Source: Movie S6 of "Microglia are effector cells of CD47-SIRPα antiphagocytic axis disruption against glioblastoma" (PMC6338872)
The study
The authors graft human T387 glioma cells into the brains of immunodeficient NSG-Ccr2RFP/wt-Cx3cr1GFP/wt mice, treat them with an anti-CD47 antibody or control IgG, and ask how brain-resident microglia and infiltrating macrophages behave towards the tumor cells.

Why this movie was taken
It is part of the intravital imaging through a cranial window in anaesthetised mice, here of the hemisphere contralateral to the implanted tumor. The legend does not state the treatment; the main text suggests a control animal, but this is unsure. Green: Cx3cr1-GFP microglia; blue: EBFP2 tumor cells; red, if present: Ccr2-RFP macrophages. Two-photon time series, combined z-stack of 10 µm, shown as one panel in an Imaris view with a grid. Scale bar 70 µm. The legend gives 90 min in total; the printed clock runs only from 0:00:00 to 0:01:00 over 61 frames, so it probably counts frames and not real time.

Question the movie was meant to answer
What do microglia and their processes do over time around single tumor cells, and do the tumor cells change in position or number?

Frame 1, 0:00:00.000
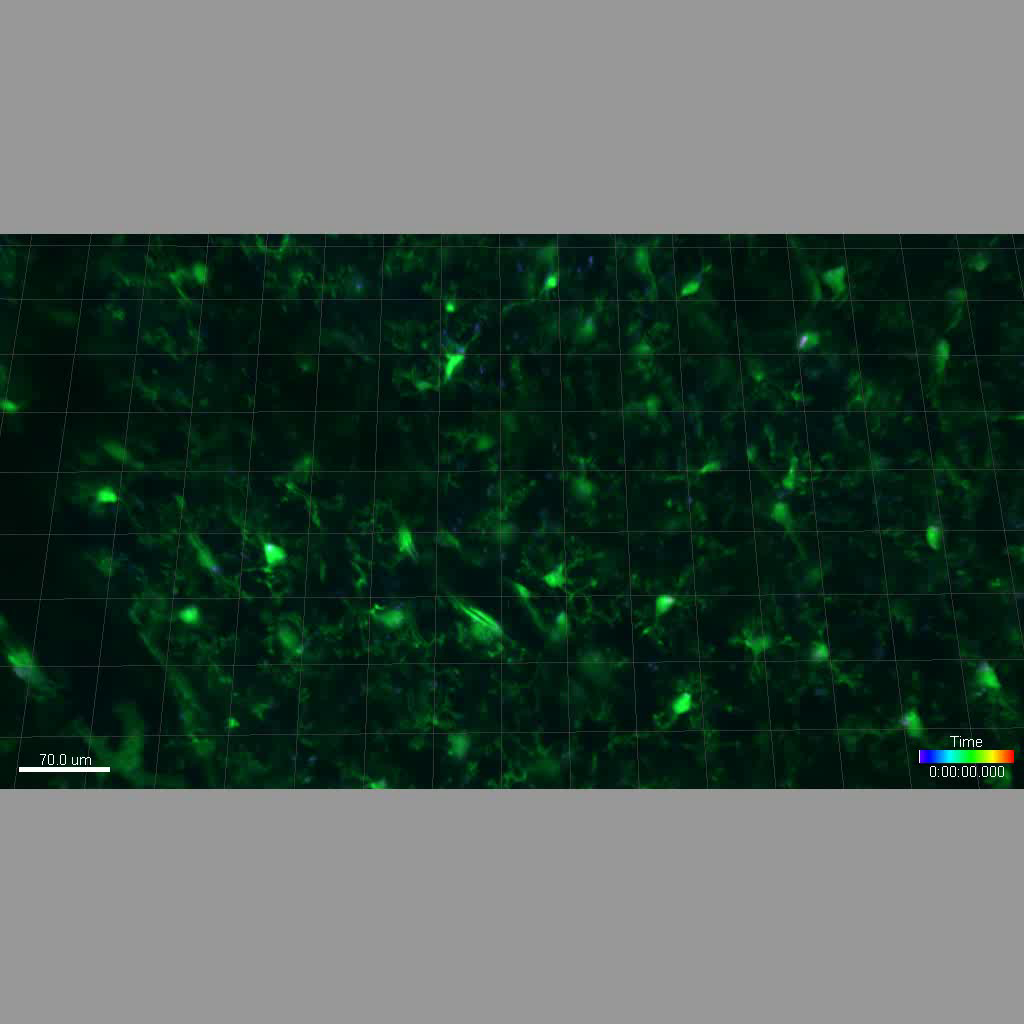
Microglia, the brain's resident macrophages, tile this cortex contralateral to the graft, and the Cx3cr1-GFP reporter fills their small somata and branching processes. Somata lie roughly 40–80 µm apart, and several bear fine, crooked arbors that reach into the neuropil, so the population looks largely ramified, as expected of surveying tissue. In healthy brain, such somata stay put while their processes extend and retract over minutes, sampling synapses, vessels and debris; a single frame cannot show that motion. Some cells are elongated and share an orientation, probably because they lie along vessels, where perivascular macrophages can also express Cx3cr1.

NSG mice lack T, B and NK cells, leaving innate phagocytes as the main cellular defence. Glioma CD47 normally engages SIRPα on phagocytes and inhibits engulfment, and anti-CD47 removes that brake. Whether this animal received antibody is not stated.

EBFP2 signal is limited to faint specks and a few tinted patches on GFP-positive somata. These could be tumor material, but autofluorescence or bleed-through is equally plausible, and I see no unambiguous whole tumor cell or Ccr2-RFP macrophage. The baseline is therefore spaced microglia without obvious clustering; later frames can test whether processes or somata converge on any tumor target.

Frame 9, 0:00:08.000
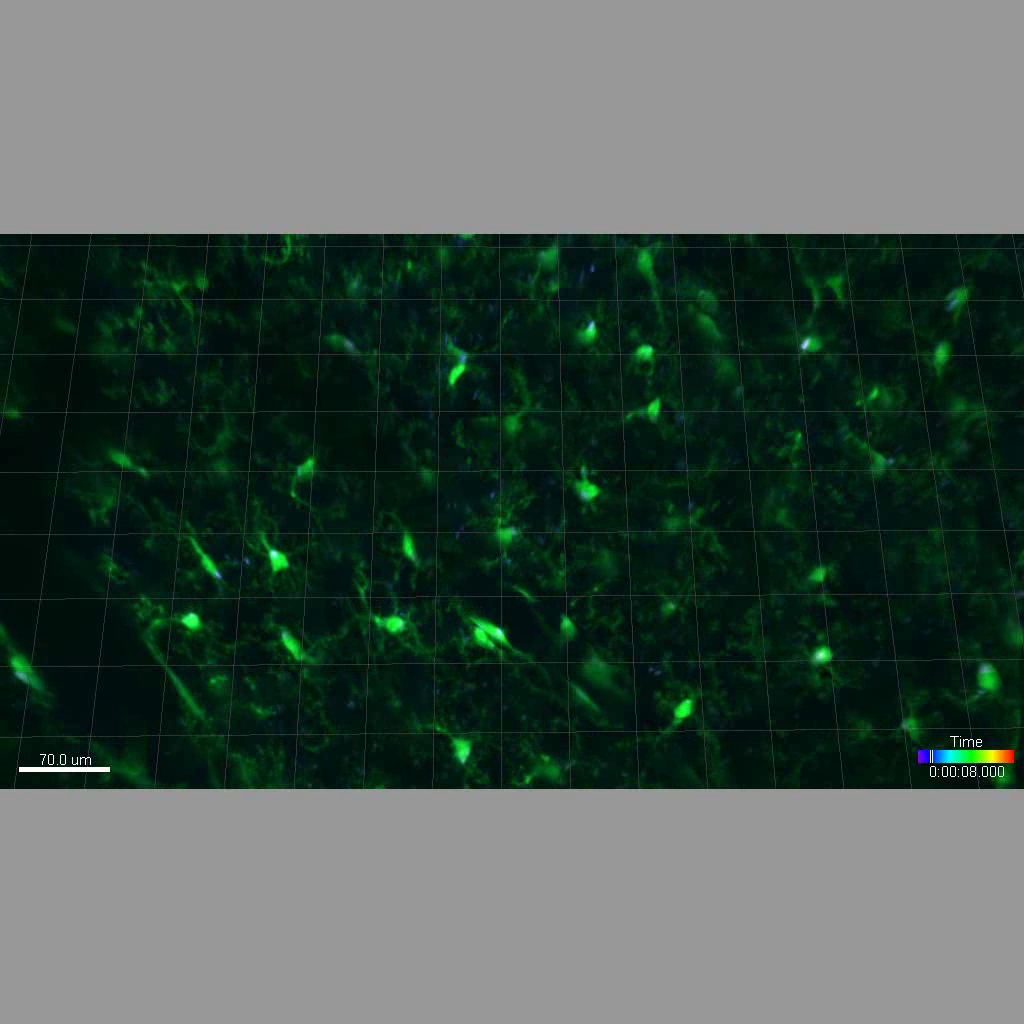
The microglia mostly hold their places, and the apparent turnover of cells probably isn't migration. Several somata sharpen where only dim blurs lay before, while ramified neighbours fade in place. These changes occur together across the tissue, mainly in the first half of the interval, which fits a small shift in imaging depth bringing other cells into the 10 µm slab. Cells visible throughout, including the branched soma left of centre and the bright bent cell near the top, move only a few micrometres. If 61 frames span 90 minutes, this interval is roughly 12 minutes, long enough for surveying processes to remodel, but the depth shift hides such changes.

Long, thin GFP-positive profiles now lie more clearly beside dark, aligned bands, strengthening the perivascular guess. The EBFP2-channel signal still marks small spots on certain somata and part of the bent cell's process. It could be ingested tumor material or autofluorescent lysosomal content. No microglia converge on a distinct tumor cell.

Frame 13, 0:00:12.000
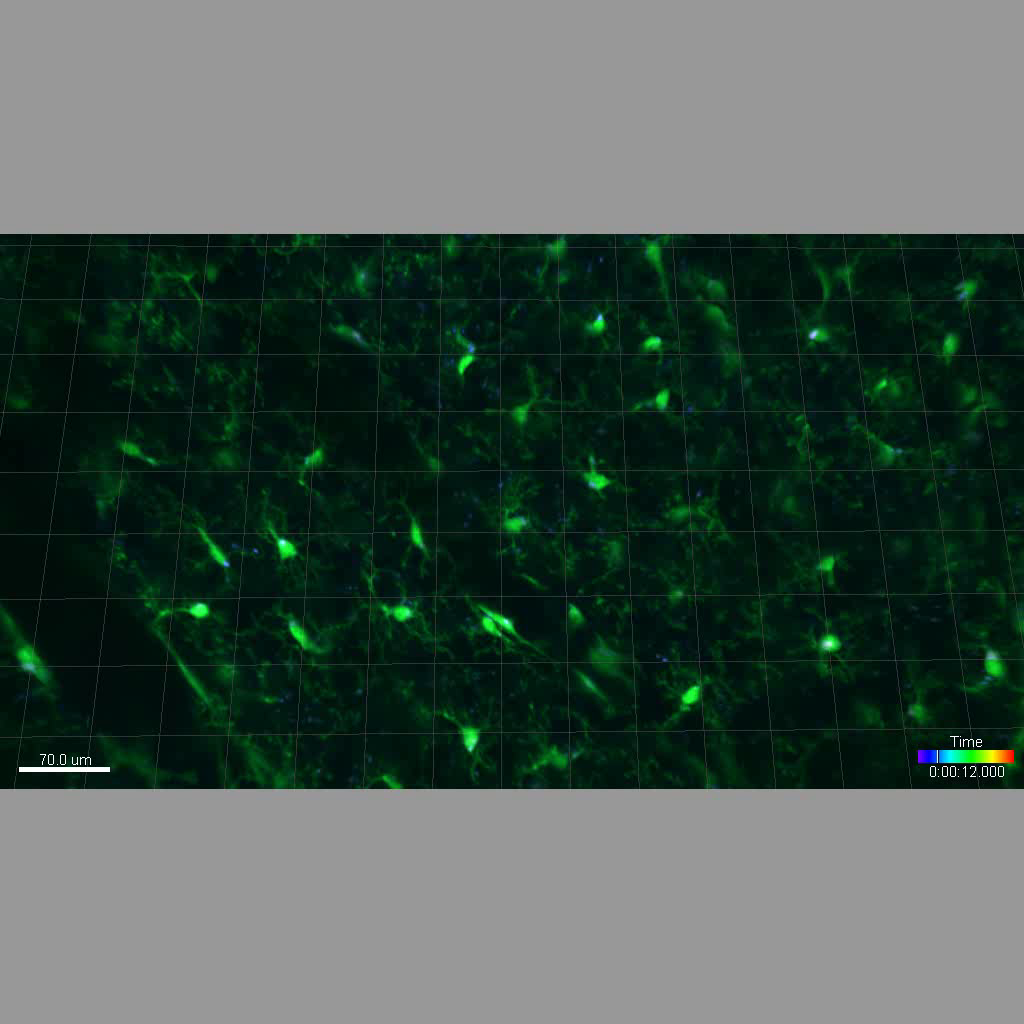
The microglia keep their territories over this interval, roughly 6 minutes if 61 frames span 90 minutes. Somata across the whole tissue shift together by about 10 µm while keeping their spacing, so the brain moved slightly under the window and the cells did not migrate. Arbors also keep their main branches. The cell near the centre still carries its fan of processes, and the neighbour below and to its left still spreads its own. Some arms look thinner and others sharper. In healthy cortex, surveying tips extend and retract at about 1–2 µm per minute, so remodelling would fit, but a small change in depth explains these differences equally well.

Two EBFP2-channel specks between the elongated cell and the branched soma to its right keep their place relative to both. Neither cell visibly reaches for them or engulfs them. Specks on other somata travel with their cells, compatible with lysosomal content, either autofluorescent or tumor-derived. No whole tumor cell is identifiable.

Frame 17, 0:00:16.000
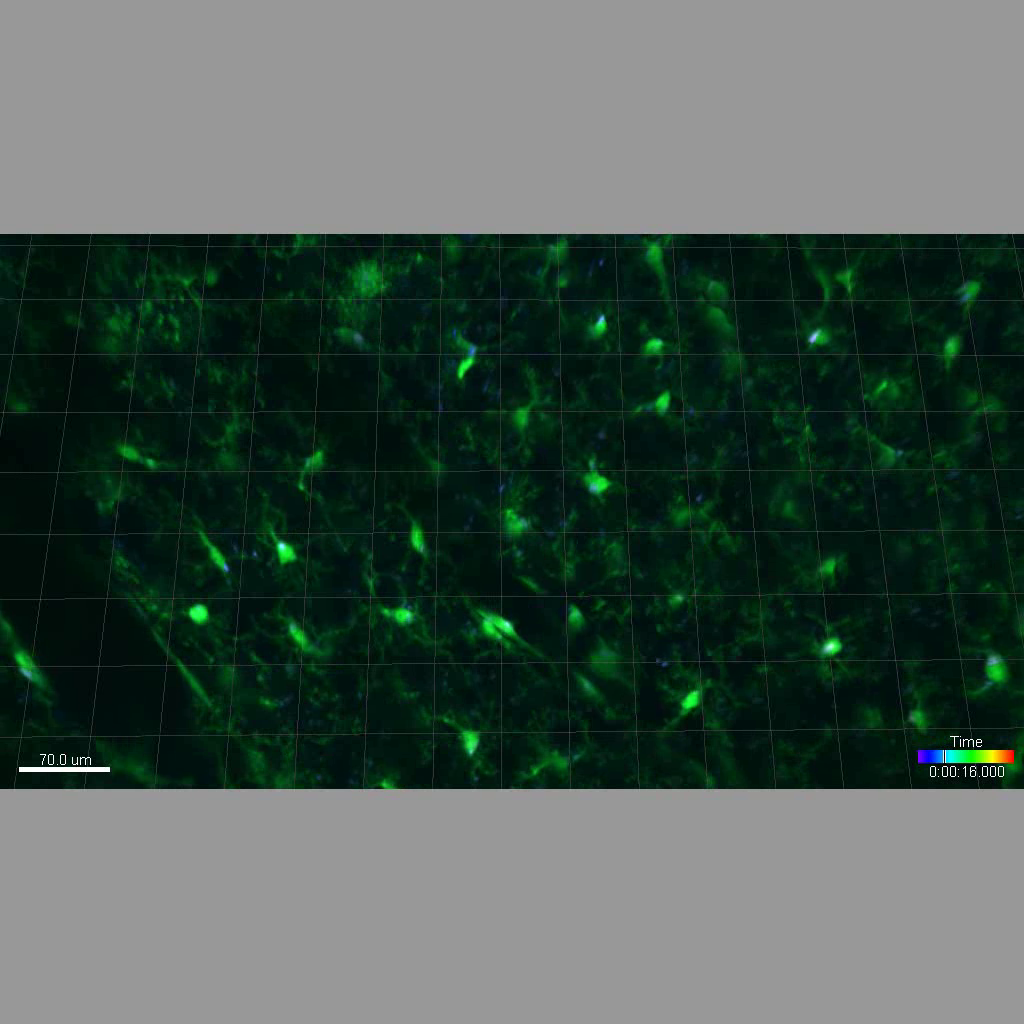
Microglia hold their positions while a fuzzy ball of GFP-positive processes appears near the top left of the tissue, and it is more likely an arbor coming into focus than processes travelling in. A soft, compact profile there first gains a halo of fine beads and streaks, then fills into a dense clump roughly 35 µm across. The total GFP at this spot stays level until the last step, about 1.5 minutes if 61 frames span 90, and then doubles. In mouse cortex, processes drawn to laser damage advance at about 1.6–2.6 µm per minute (PMC6513965), through P2Y12 sensing of ATP, which is too slow to bring in so much material at once. A microglia entering the 10 µm slab would do so easily, and the elongated cell just below fades over the same interval. A small laser or vessel injury remains possible, but nothing here reports one. No distinct EBFP2 tumor cell marks the centre.

Toward the lower left, a rounded soma loses its visible side arm, and the central cell's fan becomes clumpier. Either could be process retraction or a depth change. The paired EBFP2-channel specks hold their place without visible engulfment.

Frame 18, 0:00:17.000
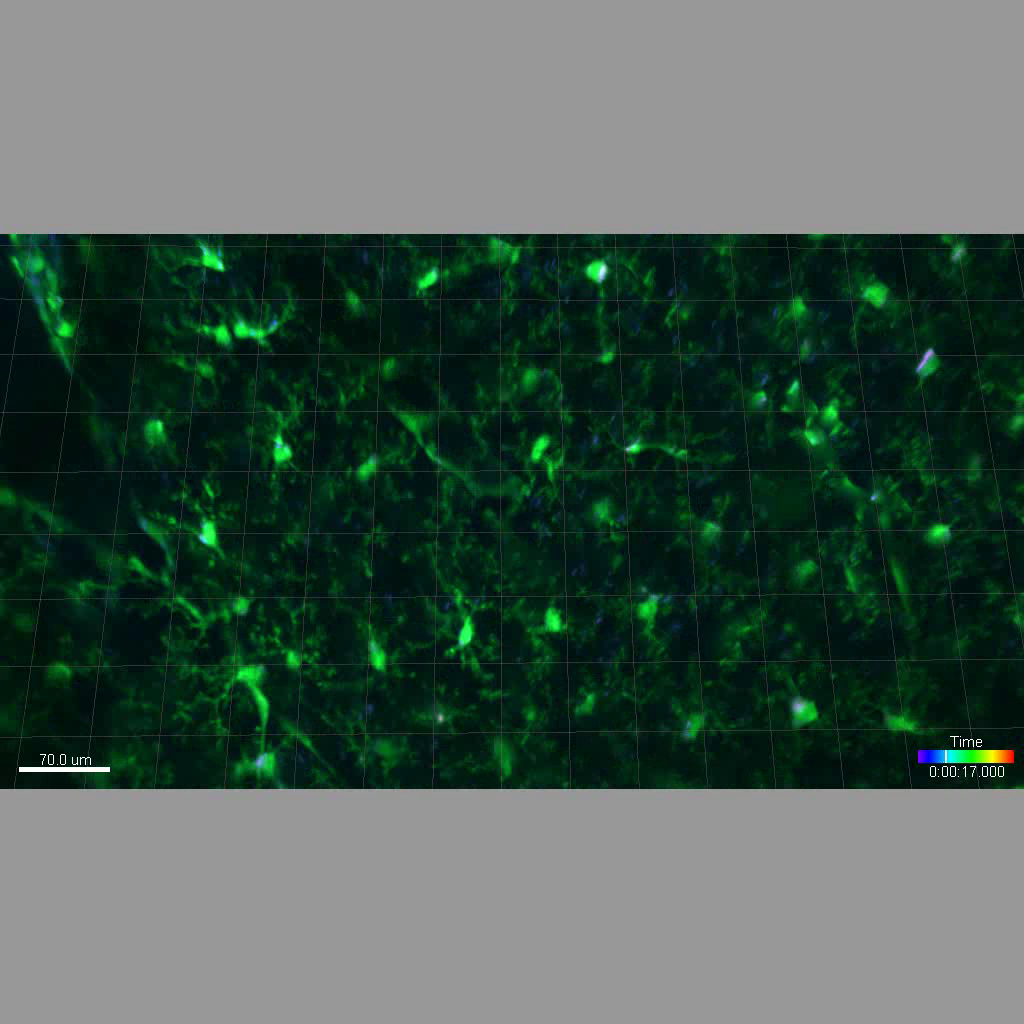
The microglia did not rearrange here; the recording now shows different tissue, or a much different depth. Every soma and vessel outline is replaced in one frame, about 1.5 minutes if 61 frames span 90, whereas microglial somata hardly move in that time. The fuzzy clump of processes near the top left therefore can't be followed, and whether it was an arbor or a response to damage stays untested.

The newly visible microglia are again spaced and mostly ramified, with fine, bushy arbors filling much of the neuropil between somata, consistent with surveillance. GFP-positive cells line the edge of a dark band at the upper left, probably perivascular macrophages or vessel-associated microglia. A smooth, dim, branching profile near the centre may follow a capillary.

At the upper right, a slender profile roughly 20 µm long carries mixed-channel signal beside GFP. Ccr2-RFP, EBFP2 material or autofluorescence could explain it, so neither an infiltrating macrophage nor engulfment is established. This frame becomes the new baseline.

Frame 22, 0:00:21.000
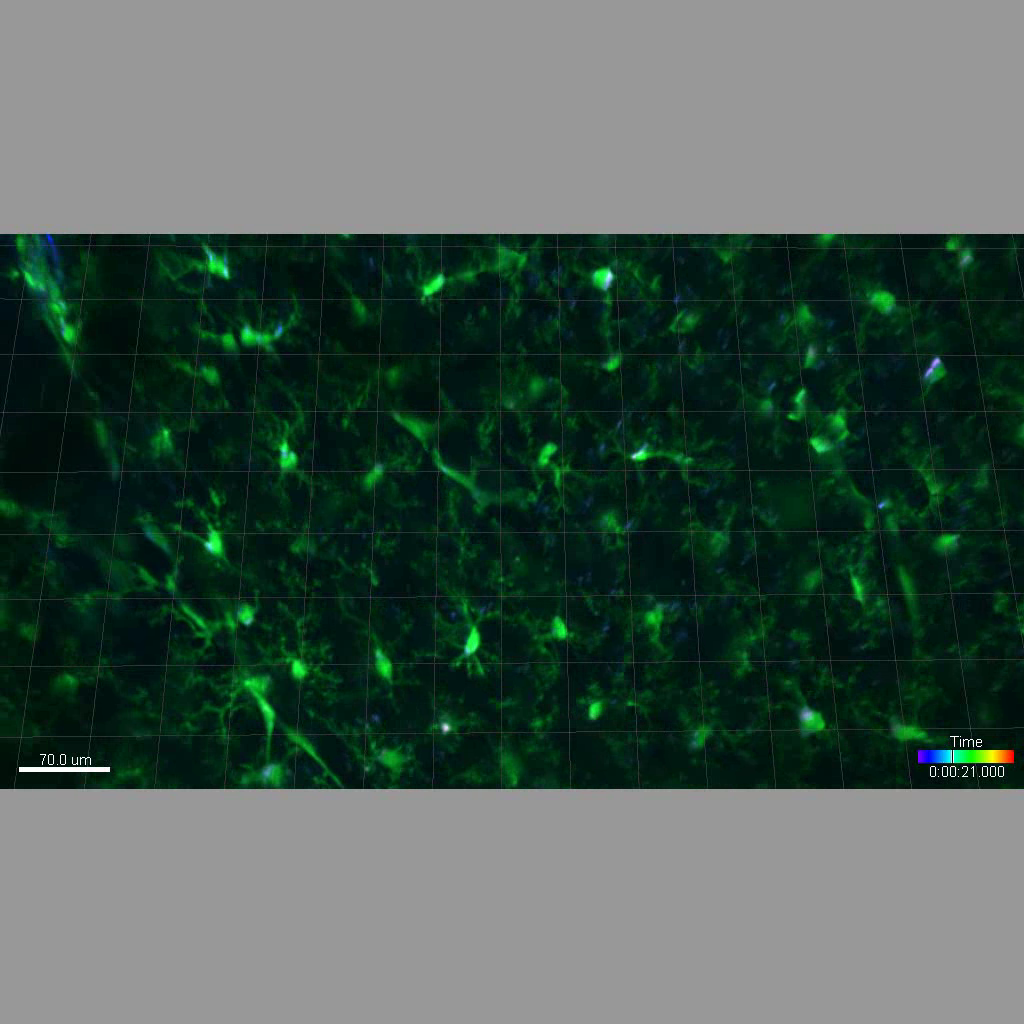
The microglia keep their territories over about 6 minutes (if 61 frames span 90), while their arbors look more extended. Somata across the tissue drift together by roughly 7–9 µm with their spacing intact, so this is tissue motion and not migration. Toward the lower left, a small microglia gradually displays a radial crown of fine branches, and the bright cell right of it shows a clearer fan of lower processes. Surveying tips can grow this fast, but other somata dim and a ramified cell emerges at the far right, so a slow depth change probably accounts for much of it.

The smooth central profile keeps its course as its middle brightens, consistent with a cell wrapped along a capillary. EBFP2-channel signal strengthens along the upper-left vessel wall; collagen second-harmonic signal or autofluorescence could explain this linear streak as well as tumor material.

The slender mixed-channel profile stays beside its GFP-positive neighbour, with no visible crawling or engulfment. No processes converge on a recognisable tumor cell.

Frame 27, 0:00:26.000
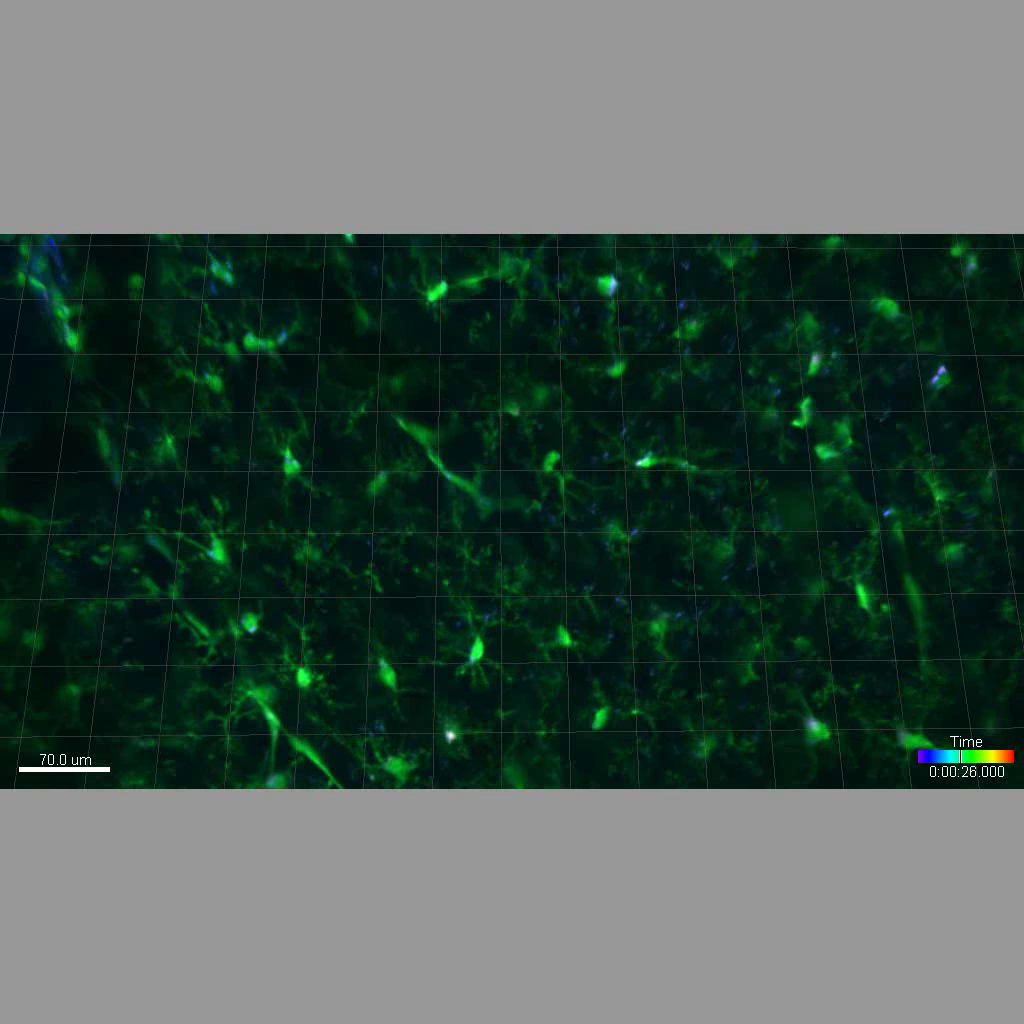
Microglia keep surveying from fixed positions, with no sign of recruitment. Over about 7 minutes (if 61 frames span 90), somata across the tissue creep together by another 6–8 µm with their spacing unchanged, so the brain is still drifting slowly under the window. Between the central capillary-like profile and the somata below it, a lacy field of fine GFP-positive branches gradually resolves without a soma. It is probably the distal arbor of a microglia lying just outside the slab. Meanwhile, the radial crown toward the lower left thins. Tip growth and retraction could produce both changes, but nearby the long diagonal profile brightens as an overlapping vertical one fades, which favours a continuing depth shift.

The slender mixed-channel profile moves only with the tissue and now looks more broken up. Its lack of crawling argues against a motile Ccr2 macrophage, though not against a resting one. Signal along the upper-left vessel stays at the wall, consistent with collagen or autofluorescence. No processes converge on a recognisable tumor cell.

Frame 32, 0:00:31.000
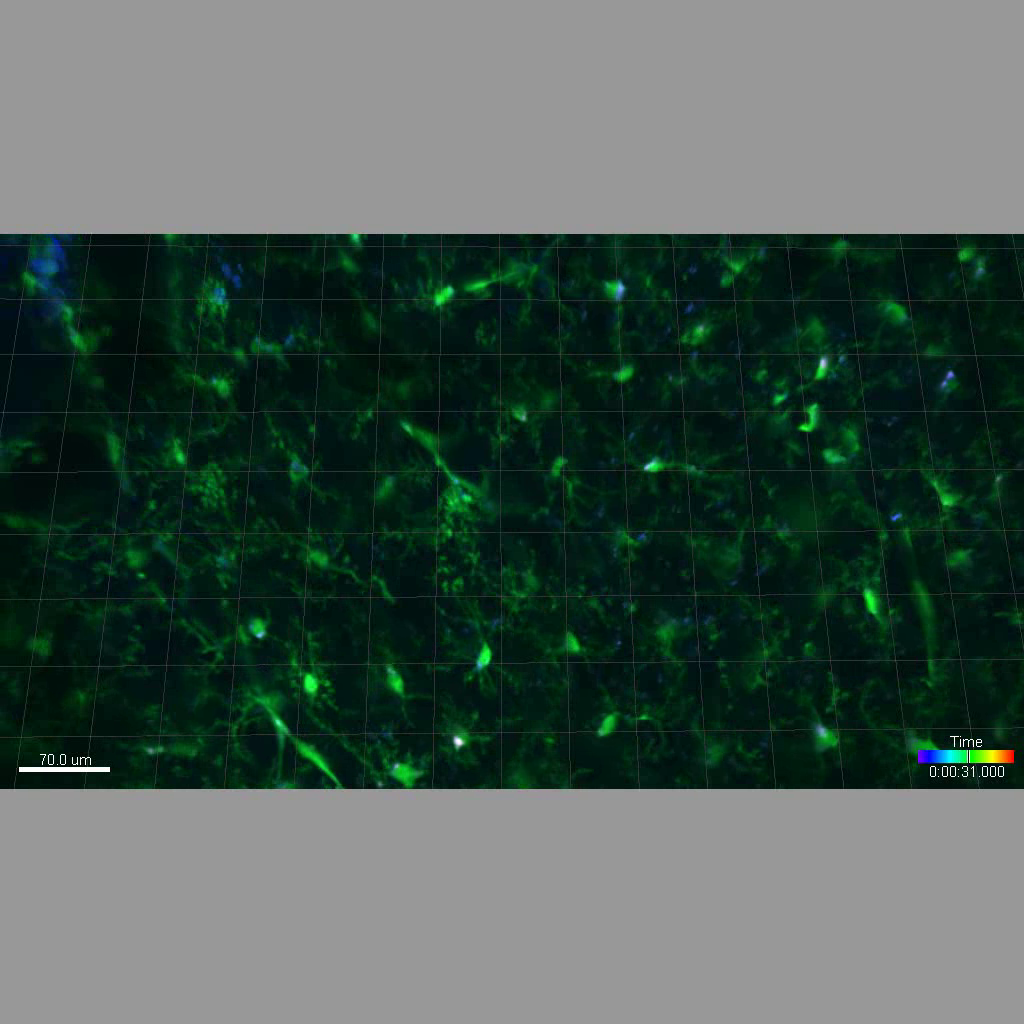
Microglial processes come into view as balls of beads at three sites, and the slowly sinking slab probably reveals them more than the cells redirect them. Within about 7 minutes (if 61 frames span 90), beads appear around an EBFP2-channel patch at the upper left, below the capillary-like profile, and left of it. Somata stay put apart from a shared tissue shift of about 7 µm.

Left of the capillary, scattered beads tighten into a ball within about 3 minutes while the total GFP there more than doubles. Processes steering through P2Y12 toward laser-damaged tissue in other cortex advance at only about 1.6–2.6 µm per minute (PMC6513965), so new GFP-filled material is more likely entering the slab. Beads would then be process tips cut across, and the lacy field seen before fits an arbor lying just outside the slab. Real convergence on brief local ATP, from laser microdamage or capillary leakage, remains a guess.

Two sites matter for the tumor question. At the upper left, beads crowd around an EBFP2-channel patch about 11 µm across, and below the capillary they surround a fainter speck a few micrometres wide. These tips may be touching tumor material, but a microglia's own arbor lying over it would look the same. Beside the upper-left vessel, EBFP2-channel signal also thickens into a mass about 30 µm wide. No engulfment is visible.

